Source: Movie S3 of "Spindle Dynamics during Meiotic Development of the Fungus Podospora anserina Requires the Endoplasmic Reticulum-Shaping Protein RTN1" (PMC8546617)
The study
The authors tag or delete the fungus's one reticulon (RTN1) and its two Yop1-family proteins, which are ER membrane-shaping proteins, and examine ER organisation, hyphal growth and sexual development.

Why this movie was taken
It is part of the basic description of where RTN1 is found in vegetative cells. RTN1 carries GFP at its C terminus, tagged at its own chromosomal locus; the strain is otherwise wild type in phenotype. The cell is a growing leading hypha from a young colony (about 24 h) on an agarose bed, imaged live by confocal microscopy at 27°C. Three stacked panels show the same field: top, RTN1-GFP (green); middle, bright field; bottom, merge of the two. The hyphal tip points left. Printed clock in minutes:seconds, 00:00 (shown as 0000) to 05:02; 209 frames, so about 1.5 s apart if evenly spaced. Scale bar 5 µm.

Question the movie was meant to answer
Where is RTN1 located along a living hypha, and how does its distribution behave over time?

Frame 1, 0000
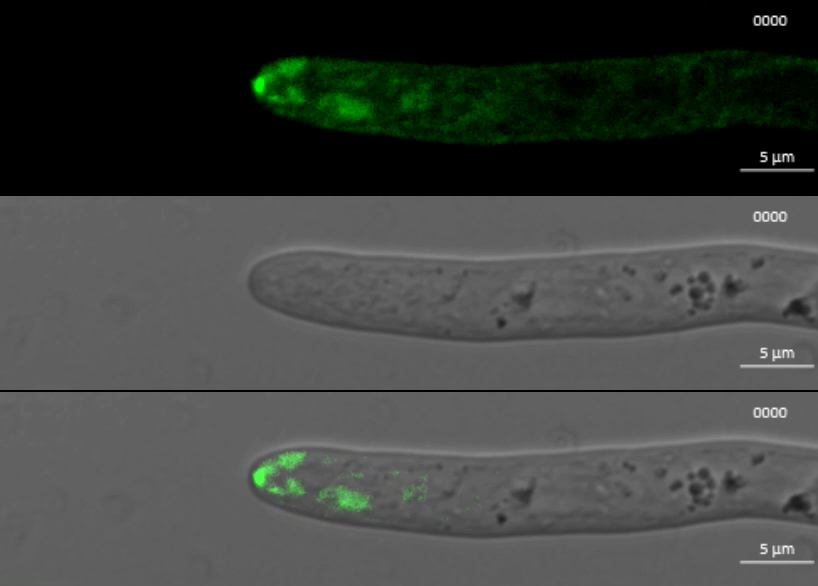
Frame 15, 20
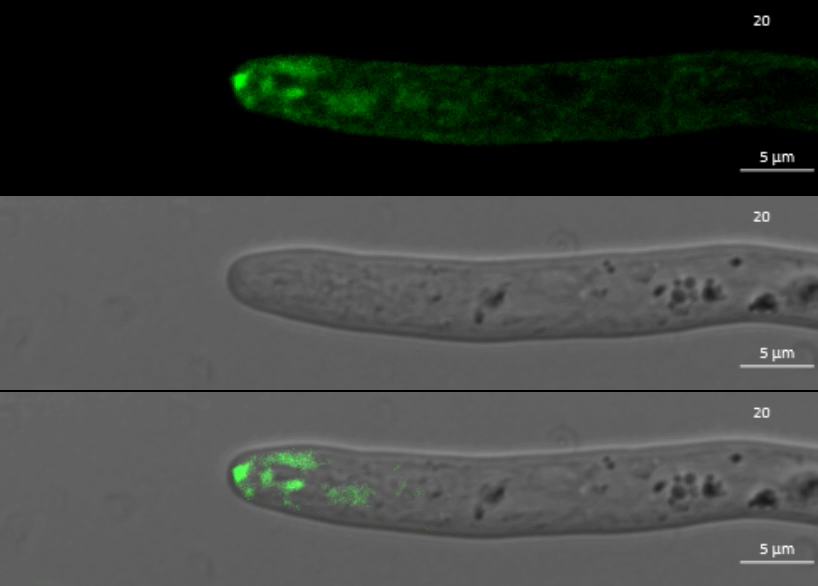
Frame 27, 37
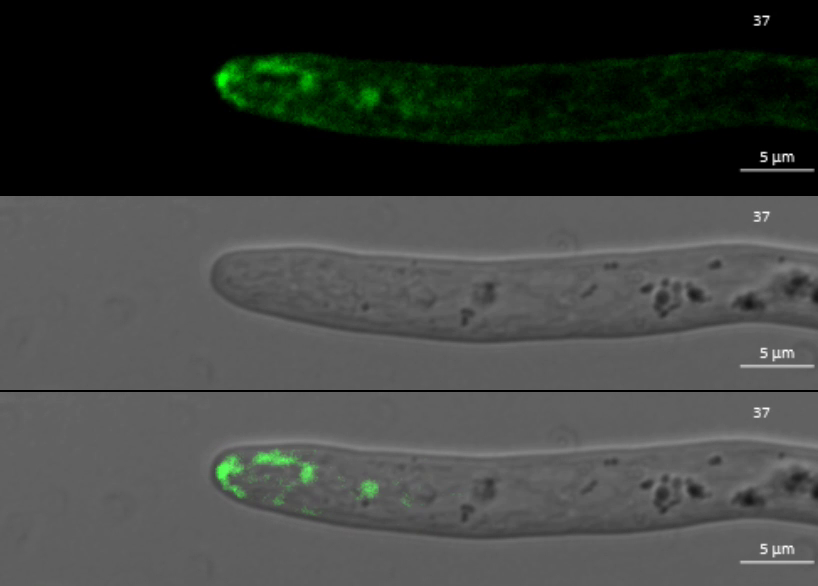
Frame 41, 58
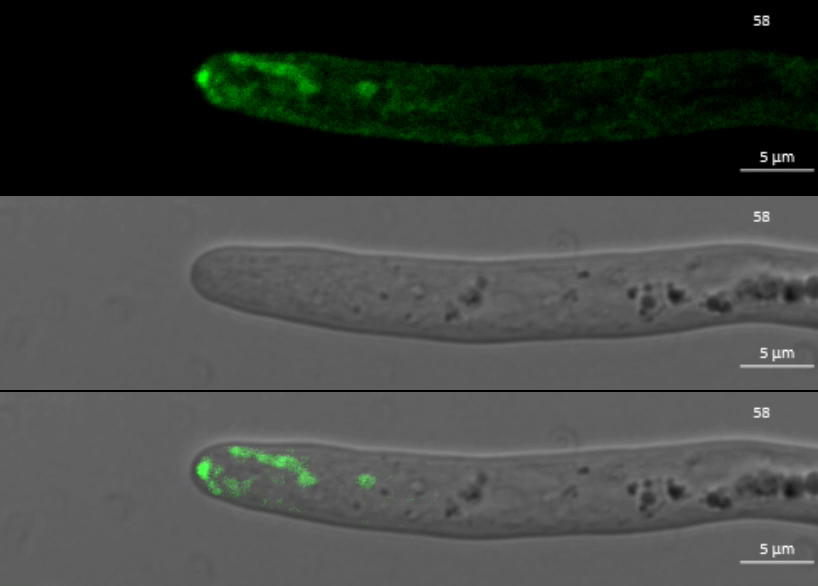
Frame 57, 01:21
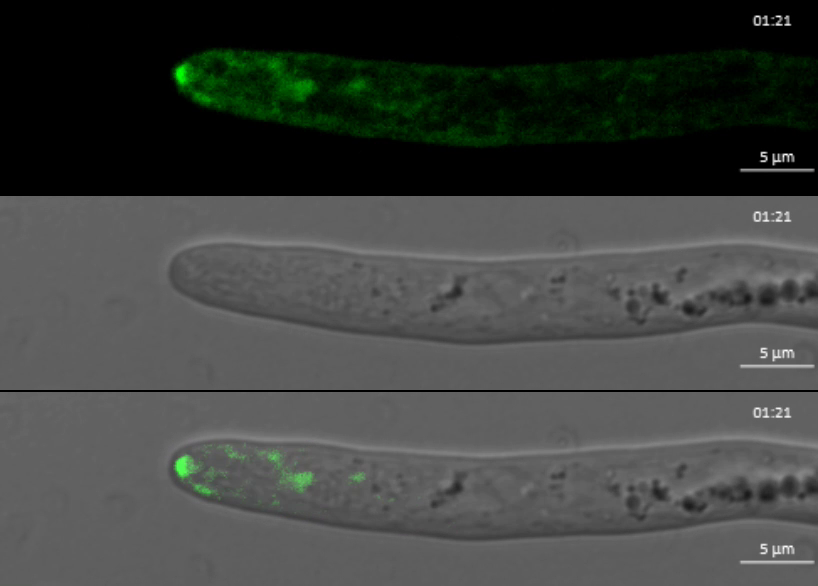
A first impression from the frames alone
Dense RTN1 foci appear one after another and stay nearly fixed relative to the wall, roughly 5–7 µm apart. Seen: four successive dense domains dominate the subapex. The first was present from the start and condensed by about 00:37. The second condensed at about 01:21–01:34, the third at 02:38–02:48 and the fourth at 04:44. Each stays within about 1 µm of its place while its neighbours form closer to the advancing tip. Rough reading of the sheets puts their positions along the wall about 5, 6.5 and 7 µm apart, although the intervals lengthen as growth slows. Inference: the hypha may lay down cortex-linked ER domains according to distance grown rather than elapsed time. Four foci in one plane are too few to establish regularity.

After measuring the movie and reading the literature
Membrane patches stall behind a growing fungal tip
In one growing fungal cell, bright membrane patches just behind the tip stayed almost still against the cell wall while material further back moved forward nearly as fast as the tip; granules also tended to be slower there, and the patches were not evenly spaced as first proposed.

First, what could not be tested: nothing here shows what holds the patches, there is no z-stack, and individual patches were tracked in one hypha only.

Behind the growing tip, RTN1-GFP gathers into bright ER patches. The first reader saw four, each fixed to the wall, 5-7 µm apart, and suggested cortex-linked ER laid down by distance grown. Near-fixity is largely real in this hypha; regular spacing was not confirmed, and the cortical reading is not supported.

Frames are neither repeated nor spliced, and debris outside the cell barely moves before the focus jumps near 4:00. Against the wall, 5 of 6 patches drifted at under 1 µm/min, while the tip advanced 3.6-9.2 µm. Two of those five were missed by the reader. The sixth, F4, seen for 16 s, moved rearward at 2.4 µm/min, and F1 wanders 2.7 µm. Simultaneous gaps of 3.7, 3.7 and 1.9 µm contradict 5-7 µm; only F2-F3 and F3-F4 fit. Peak gaps are slightly more even than in randomised profiles, but dependent frames and a minimum gap make this weak.

Texture correlation, which uses no chosen patches, gives a graded picture: about 0.1 µm/min 5-8.5 µm behind the tip, rising to 3.0 µm/min by 22-26 µm, with the tip at 3.2. A second growing hypha repeats it after stage drift is removed, 0-1 µm/min near the tip and 2.6 at 15-22 µm, making 2 of 2, although its middle third gives 1.6 µm/min at 5-8.5 µm. A third hypha is paused and uninformative.

Is this the ER holding on to the wall? Probably not specifically. Bright granules in the main movie show a similar gradient, 0.3 µm/min at 6-10 µm to 2.9 at 24-32 µm. But near-tip granules are few, three closest to the tip had a median of 1.65, and fixed optical texture could bias speeds down. F2 and F3 often lie mid-width. I favour a general slow apical zone (about 60%, inferred), in which patches condense, stall and are left behind; fading was seen for F1 and F2.

The source paper names these subcompartments and says they fuse, divide and move; the figures viewed (1-4, 6) are static. The nearest paper opened, PMC12427119, reports bidirectional movement and RTN1 membrane flow from the Spitzenkörper converging on them. I found no wall-frame speed or spacing in the passages read. This is a modest quantified extension of known behaviour.

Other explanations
(a) Cortex-tied ER domains laid down per distance grown (the reader). For: near-zero texture speed at 5-8.5 µm; peak gaps slightly more even than the phase-randomised null. Against: gaps 1.9-6.7 µm; F1 wanders; F1 and F2 shift laterally by over 1 µm; F2 and F3 are often mid-width in a plane that also holds the Spitzenkörper, though upper or lower cortex is not excluded; granules also tend to be slow. About 10%. (b) ER-specific holding by cytoskeleton, with granules slowed secondarily: not testable here, no marker. About 18%. (c) Continuous ER passing through one optical plane: can explain brightening and fading, less easily 2 min of near-constant axial position in F1-F3; not excluded without z-stacks. About 10%. (d) Drift, repeated frames, bleaching: stable reference before frame ~163 and no splices; bleaching cannot create new patches. About 2%.

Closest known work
Nearest, opened in passages: PMC12427119 (2025, same organism and RTN1-GFP). Same: apical ER subcompartments with anterograde and retrograde displacements, fusion and division, and RTN1 membrane flow from the Spitzenkörper converging on them. Left as new: wall-frame near-fixity of 5 of 6 patches in one hypha, the velocity gradient in 2 of 2 growing hyphae, and granules showing a similar gradient in one movie; its movies were not examined. PMC8546617 (source, opened in passages): same patches, not tracked. PMC3691152 (A. nidulans Sec63 ER; opened in passages): plasma-membrane-associated strands near the tip, possibly attached via the endocytic actin ring; related idea, different structures. PMC12069525 (T. reesei; not opened, search opening only): tipward streaming correlates with extension. A flow search showed no apical velocity gradient in the titles and openings returned.

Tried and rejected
Regular 5-7 µm spacing: rejected by tracks and by overlooked patches. Unguided nearest-neighbour tracks swapped identities (F1 and F2 merge by 195 s; F3 and F3b share an early path), so guided, time-limited tracks were used; they are held within 1 µm of a hand-read path and describe position rather than test it blindly. Texture correlation is the path-free check. S5 before correction seemed to show backward-moving patches; that was largely stage drift of 1.6-2 px per stored frame. One granule followed in the main movie kept 18-21 µm behind the tip at 1.6-3.2 µm/min, fitting rear flow. S4 discarded as paused. First script failed on a missing module. Individual-patch tracking in S5 and viewing the Fig S3 image page were not done: the call budget was spent.

